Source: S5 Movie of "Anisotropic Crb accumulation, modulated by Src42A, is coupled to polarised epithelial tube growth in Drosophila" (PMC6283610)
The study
The authors examine how tracheal tubes of Drosophila embryos grow in length, looking at the apical polarity protein Crumbs (Crb) and the kinase Src42A in cells of the dorsal trunk, the main tracheal tube.

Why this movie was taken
It is one of a set of FRAP (photobleaching) recordings at longitudinal junctions (along the tube axis) or transverse junctions (perpendicular to it), in control and Src42A-downregulated embryos. This one is a transverse junction in a stage 16 embryo, btlGal4-UASSrc42ADN; CrbGFP-C, expressing a kinase-dead dominant-negative Src42A in tracheal cells. Single grey channel: GFP-tagged Crb from the knock-in allele. Lateral view of a region of the dorsal trunk, confocal, 63x oil, 1.5 zoom. By the methods, frames are average projections of about four 1 µm sections, corrected for xy drift. Pre-bleach scans (10 in the methods) come before the bleach; post-bleach scans are every 10 s for 12 min. The caption says a white arrow marks the bleached junction; none is visible in the first or last frame. No printed clock or scale bar.

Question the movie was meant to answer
How does CrbGFP fluorescence at the bleached transverse junction behave over time after bleaching when Src42A is downregulated?

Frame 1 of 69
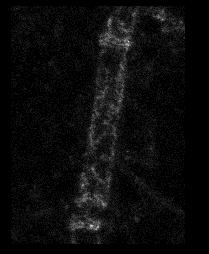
The dorsal trunk is an epithelial tube a single cell layer thick, whose cells turn their apical membranes toward the lumen. Crumbs, a transmembrane apical polarity protein, lies in this membrane and is typically enriched in the subapical region beside the adherens junctions, so CrbGFP traces both the tube outline and the cell contacts. Here it lines the two luminal flanks and forms a faint oblique mesh between them, probably the apical cell borders. Stronger bands cross the tube near both ends of the field; they are probably Crb-rich rings at fusion cells, where neighbouring segments joined, though no marker confirms this.

In other work, junctional Crb is maintained by exocytosis, endocytosis and recycling, with its cytoplasmic tail anchoring it to partners such as Stardust. Src42A promotes lengthening along the tube axis, and these tracheal cells express a kinase-dead form to block it. Bleaching a transverse junction destroys GFP fluorescence without removing the protein, so any return would report exchange with unbleached Crb, by membrane diffusion or vesicle delivery.

At this point the tube is continuous and Crb is still apically organised despite the Src42A block. I cannot identify a bleached junction: the dim stretches could be naturally Crb-poor or out of focus, so this frame alone does not show whether bleaching has occurred.

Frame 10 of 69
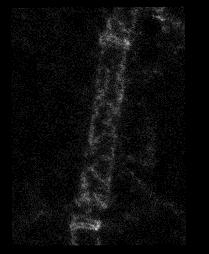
Crb stays in place along the dorsal trunk over this interval, with no abrupt local loss to mark a bleach and no dim junction steadily refilling. The two luminal flanks, the oblique cell borders and the strong transverse bands persist, and their brightness varies no more than the noise between neighbouring scans. Either these are pre-bleach scans, or any bleached junction is too faint to pick out, so they say nothing yet about Crb turnover when Src42A is blocked.

The strongest band, at the lower end of the tube, now resolves into two closely spaced lines across it. That fits the narrow, ring-shaped fusion cells, with Crb concentrated at their borders, and so supports the earlier reading for this band. The sharpening is probably a small focus change rather than Crb moving. The broader band just above it looks more like converging oblique borders, so calling it a fusion ring is less secure.

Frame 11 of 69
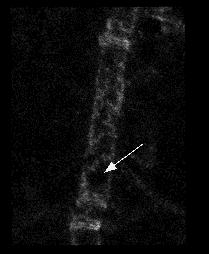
Crb at one transverse junction has just lost its GFP fluorescence. The border that ran obliquely across the tube, above the lower Crb-rich bands, was a distinct line one scan ago and is now down to background where the arrow points. So sudden and local a loss, in the eleventh frame after ten stable ones, is the bleach rather than Crb leaving the membrane, which settles that the earlier frames were pre-bleach.

The Crb molecules are presumably still there, only dark. The opposite flank, the borders just above and the fusion-like ring below keep their signal, leaving unbleached Crb nearby; the flank where the junction ends looks dimmer, perhaps partly bleached. Refilling could come along the membrane from these neighbours or, known from other work, by vesicle delivery. This is the starting point for recovery, so it does not yet show how blocking Src42A affects Crb turnover.

The ring's two lines have blurred again, consistent with focus or noise.

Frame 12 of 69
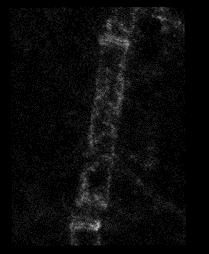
Crb at the bleached junction has not measurably exchanged with unbleached protein in this one-scan interval, about 10 s by the methods. The stretch the arrow marked is still near background, while the curved line of Crb just above it, the opposite flank and the bands below keep most of their signal. An unbleached supply is therefore close by, but too little has arrived by membrane diffusion or vesicle delivery to rise above the noise. That argues against a large, freely mobile pool refilling the junction within seconds, though one scan cannot separate slow exchange from a stably anchored fraction, or attribute either to the Src42A block.

The flank where the junction ends shows as a thin continuous line but carries only about 70% of its pre-bleach signal, whereas the same flank farther up has changed little. It was therefore probably caught at the edge of the bleach, which leaves part of the nearest Crb on that side dark as well. Its slight gain over this scan is too small to count as recovery.

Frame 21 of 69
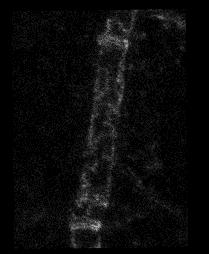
Crb at the bleached transverse junction has begun to return, very slowly, roughly 100 s after the bleach if each frame is one 10 s scan. No single scan shows a restored line, but signal along the original course creeps upward, and the last three scans average about a tenth of what the bleach removed. The unbleached rings and the opposite flank hold their brightness, so neither general photobleaching nor overall brightening explains this.

The gain appears first toward the end that meets the unbleached curved border, as expected if Crb enters along the membrane from that vertex, though blur from the vertex or local vesicle delivery could look similar. Most of the junctional Crb has not been replaced, so it is probably retained by its apical partners and the crowded junctional membrane. The adjoining flank, partly bleached too, remains at about two thirds of its original signal. Without a control the slowness cannot be assigned to the Src42A block.

The curved border now looks broken and the upper flank sharper, but both fluctuate between scans, so I do not read them as Crb redistributing.

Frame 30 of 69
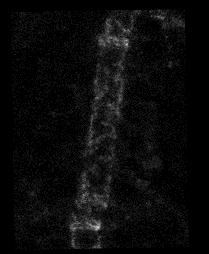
Crb continues to return slowly to the bleached transverse junction, which has regained about a fifth of its lost signal by about 190 s after the bleach. The return is a faint, diffuse rise spread over the bleached stretch rather than a restored line, so it is hard to see in any one scan, but it grows across this interval while the rings stay level. The partly bleached flank beside it has also climbed, to roughly three quarters of its original signal. Slow exchange at both places fits a small mobile Crb fraction beside a larger retained pool; whether blocking Src42A contributes needs the control.

The unbleached border that meets the junction at its far end is now somewhat dimmer than before the bleach, while the next border up the tube forms a continuous arc. In the last scan the flank farther up has faded and the oblique structure outside the trunk has dissolved into blurred patches, which probably reflects a slight focus shift and could affect single-scan readings. The fusion-like rings persist, so Crb's overall apical organisation has not visibly changed.

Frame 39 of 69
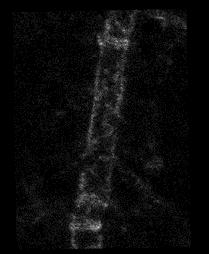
Crb has kept returning to the bleached transverse junction, reaching nearly a third of the lost signal about 280 s after the bleach. The gain is weak and diffuse along the original course, and is most line-like at the end that meets the unbleached vertex, with no stable border yet reaching the flank on the side of the outside oblique structure. That order would fit lateral entry from the unbleached vertex, although local vesicle delivery is not excluded. Most of the Crb has still not exchanged.

The short, bright line reaching into the tube from that flank is not recovery: it is a neighbouring border, just above the bleached one, that was present before the bleach and has kept the same brightness. The border joining it to the vertex has dimmed to about 60% of its pre-bleach signal. That could reflect mixing with bleached Crb, but a focus change at this border is equally possible. The rings persist, and the band above the lower ring now forms an arch, closer to a curved cell border than a second fusion ring. Whether Src42A inhibition shapes this exchange still needs the control.

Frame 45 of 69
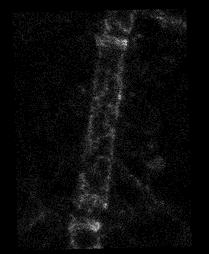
Crb at the bleached transverse junction holds its partial return at about 30% of the lost signal, roughly 340 s after the bleach, with no clear rise in this short interval. The recovered signal remains diffuse and weakest as a line near the flank on the side of the outside oblique structure. This fits a small mobile fraction beside a largely retained pool, but does not separate lateral entry from local vesicle delivery. The short line that meets this flank just above is the neighbouring unbleached border, still at about its pre-bleach brightness, and so says nothing about exchange.

Focus limits finer reading: that flank has sharpened along much of the trunk while the opposite flank has faded farther up, well beyond the bleached site. A slight tilt or focal shift explains this better than Crb moving between cells. A bright point on the sharper flank recurs at one position, so it is probably a fixed Crb-rich contact, perhaps a cell vertex, rather than a travelling vesicle. The rings persist, so Crb's apical organisation appears stable.

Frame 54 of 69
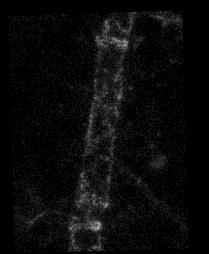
Crb has edged up again at the bleached transverse junction, to a little over a third of the lost signal about 430 s after the bleach. The rise is small compared with scan-to-scan noise, but the interval as a whole sits above the previous one, and the adjoining flank has regained most of what it lost. Signal along the original slant is still too faint to form a stable border. A slowly exchanging minority beside a mostly retained pool fits this better than either no exchange or free diffusion.

The unbleached border that meets the far end of the junction is down to about half its pre-bleach signal, while the neighbouring short border near the flank is almost unchanged. Exchange with bleached Crb could contribute, but a border farther up sharpened mid-interval and then faded, so focus may account for much of it.

The bright flank point has dimmed but stayed in place, consistent with a fixed cell contact rather than a travelling vesicle. The upper ring shows two close lines along part of its width, now supporting paired fusion-cell borders there too. Crb's overall apical organisation persists; the role of Src42A still needs the control.

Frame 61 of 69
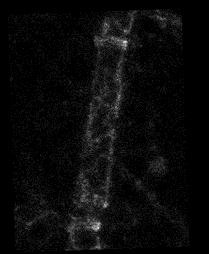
Crb at the bleached transverse junction is close to 40% of its lost signal about 500 s after the bleach, and is no longer rising clearly within this interval. Exchange therefore seems to be slowing before the junction is refilled, as expected if most Crb is retained and a smaller fraction exchanges by slow membrane entry or vesicle delivery, which this movie cannot separate. The recovered signal is still faint and broad, more line-like at the vertex end than near the flank.

The short arc at the flank and the faint oblique trail running from it are unbleached neighbours: the arc was there before the bleach, and the trail slants the opposite way to the bleached border, along the one joining the arc to the vertex. Their sharpness in this scan is not reoccupation of the junction. The adjoining flank and a border farther up sharpened in the same scan while the opposite upper flank faded, which points to focus. The fusion-like rings persist, so apical Crb organisation appears stable under the Src42A block.

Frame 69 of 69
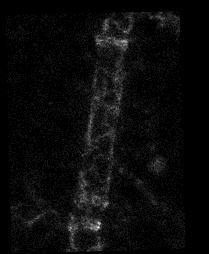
Crb at the bleached transverse junction ends the recording with a slow, incomplete return, about 40% of the lost signal roughly 580 s after the bleach and no higher than in the previous interval. Half of that return had arrived by about 190 s, so the exchange has slowed toward a plateau. A faint trace follows the original slant when neighbouring scans are pooled, but no single scan shows a restored border. This fits a minority of Crb that exchanges over minutes beside a larger retained pool, although a slower component could continue beyond the recording, and only the control can show whether blocking Src42A alters this.

The unbleached border farther up, clear through this interval, now looks straight, with a faint segment continuing toward the opposite flank in the last scan. Farther up, one flank has blurred while the other has sharpened and a mesh of cell borders shows between them, so the focal plane probably shifted. The upper ring's two lines are now clearer, strengthening the paired fusion-cell reading. Overall apical Crb organisation has held throughout.

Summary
The dorsal trunk is an epithelial tube whose cells hold Crumbs (Crb) in their apical membranes, facing the lumen. CrbGFP marked the luminal flanks, oblique cell borders, and stronger transverse bands that are probably fusion-cell rings. In other work, tracheal Crb is internalised and partly recycled to the apical membrane [PMC5517075], and Stardust stabilises it in several epithelia [PMC5180163]. Here the tracheal cells express kinase-dead Src42A. The pattern was stable for ten pre-bleach scans. At frame 11 an oblique transverse junction lost about 90% of its signal, and the adjoining flank about a third. At 10 s per scan, the junction regained about 10% of the lost signal by 100 s (frame 21), 20% by 190 s (frame 30), 30% by 280 s (frame 39) and nearly 40% by 500 s (frame 61), then stayed level to 580 s (frame 69). The return was faint and diffuse, so no single scan shows a restored border. The rings kept their brightness, so overall apical organisation did not visibly change.

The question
In this embryo, Crb at the bleached transverse junction recovers slowly and incompletely when Src42A is blocked. The gain is gradual, is larger than changes at comparable places along the tube, and is not explained by overall brightening. It suggests a mobile minority beside a larger retained pool. The route is unresolved: the line returned first near the unbleached vertex, and a border meeting it dimmed by about half, which fits lateral mixing, but focus could contribute to both. The conspicuous short line at one flank is a neighbouring unbleached border, present before the bleach. In the companion control movie, a transverse junction had regained about 20% by its last scans, against about 30% here after the same number of scans, so this pair gives no sign that the block slows exchange at transverse junctions. With one junction each, and different sharpness, a true Src42A effect needs averaged curves from many embryos.

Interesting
1. The probable fusion rings keep more CrbGFP than ordinary borders throughout, and their paired lines appear at times. Fusion cells may hold or receive Crb differently. I am confident of the enrichment, moderately so of the identity. A fusion-cell marker and FRAP on the rings would test both.

2. The distance between the two rings changes by less than 1% over the movie, although Crb borders between them fluctuate. The segment does not lengthen detectably in about ten minutes, which is unsurprising for a process taking hours. Confidence is moderate, since drift correction and tilt affect length. Hours-long imaging of ring spacing in control and Src42ADN embryos would test it.

3. A thin Crb-positive line outside the trunk, beside the lower ring, is barely detectable at the start and grows about fivefold in contrast by the end, gaining side lines. It could be a fine branch lumen or another epithelium coming into focus, because the knock-in allele reports Crb outside trachea too. Gradual focus change is likelier than new growth. A tracheal membrane marker and full z-stacks would decide.

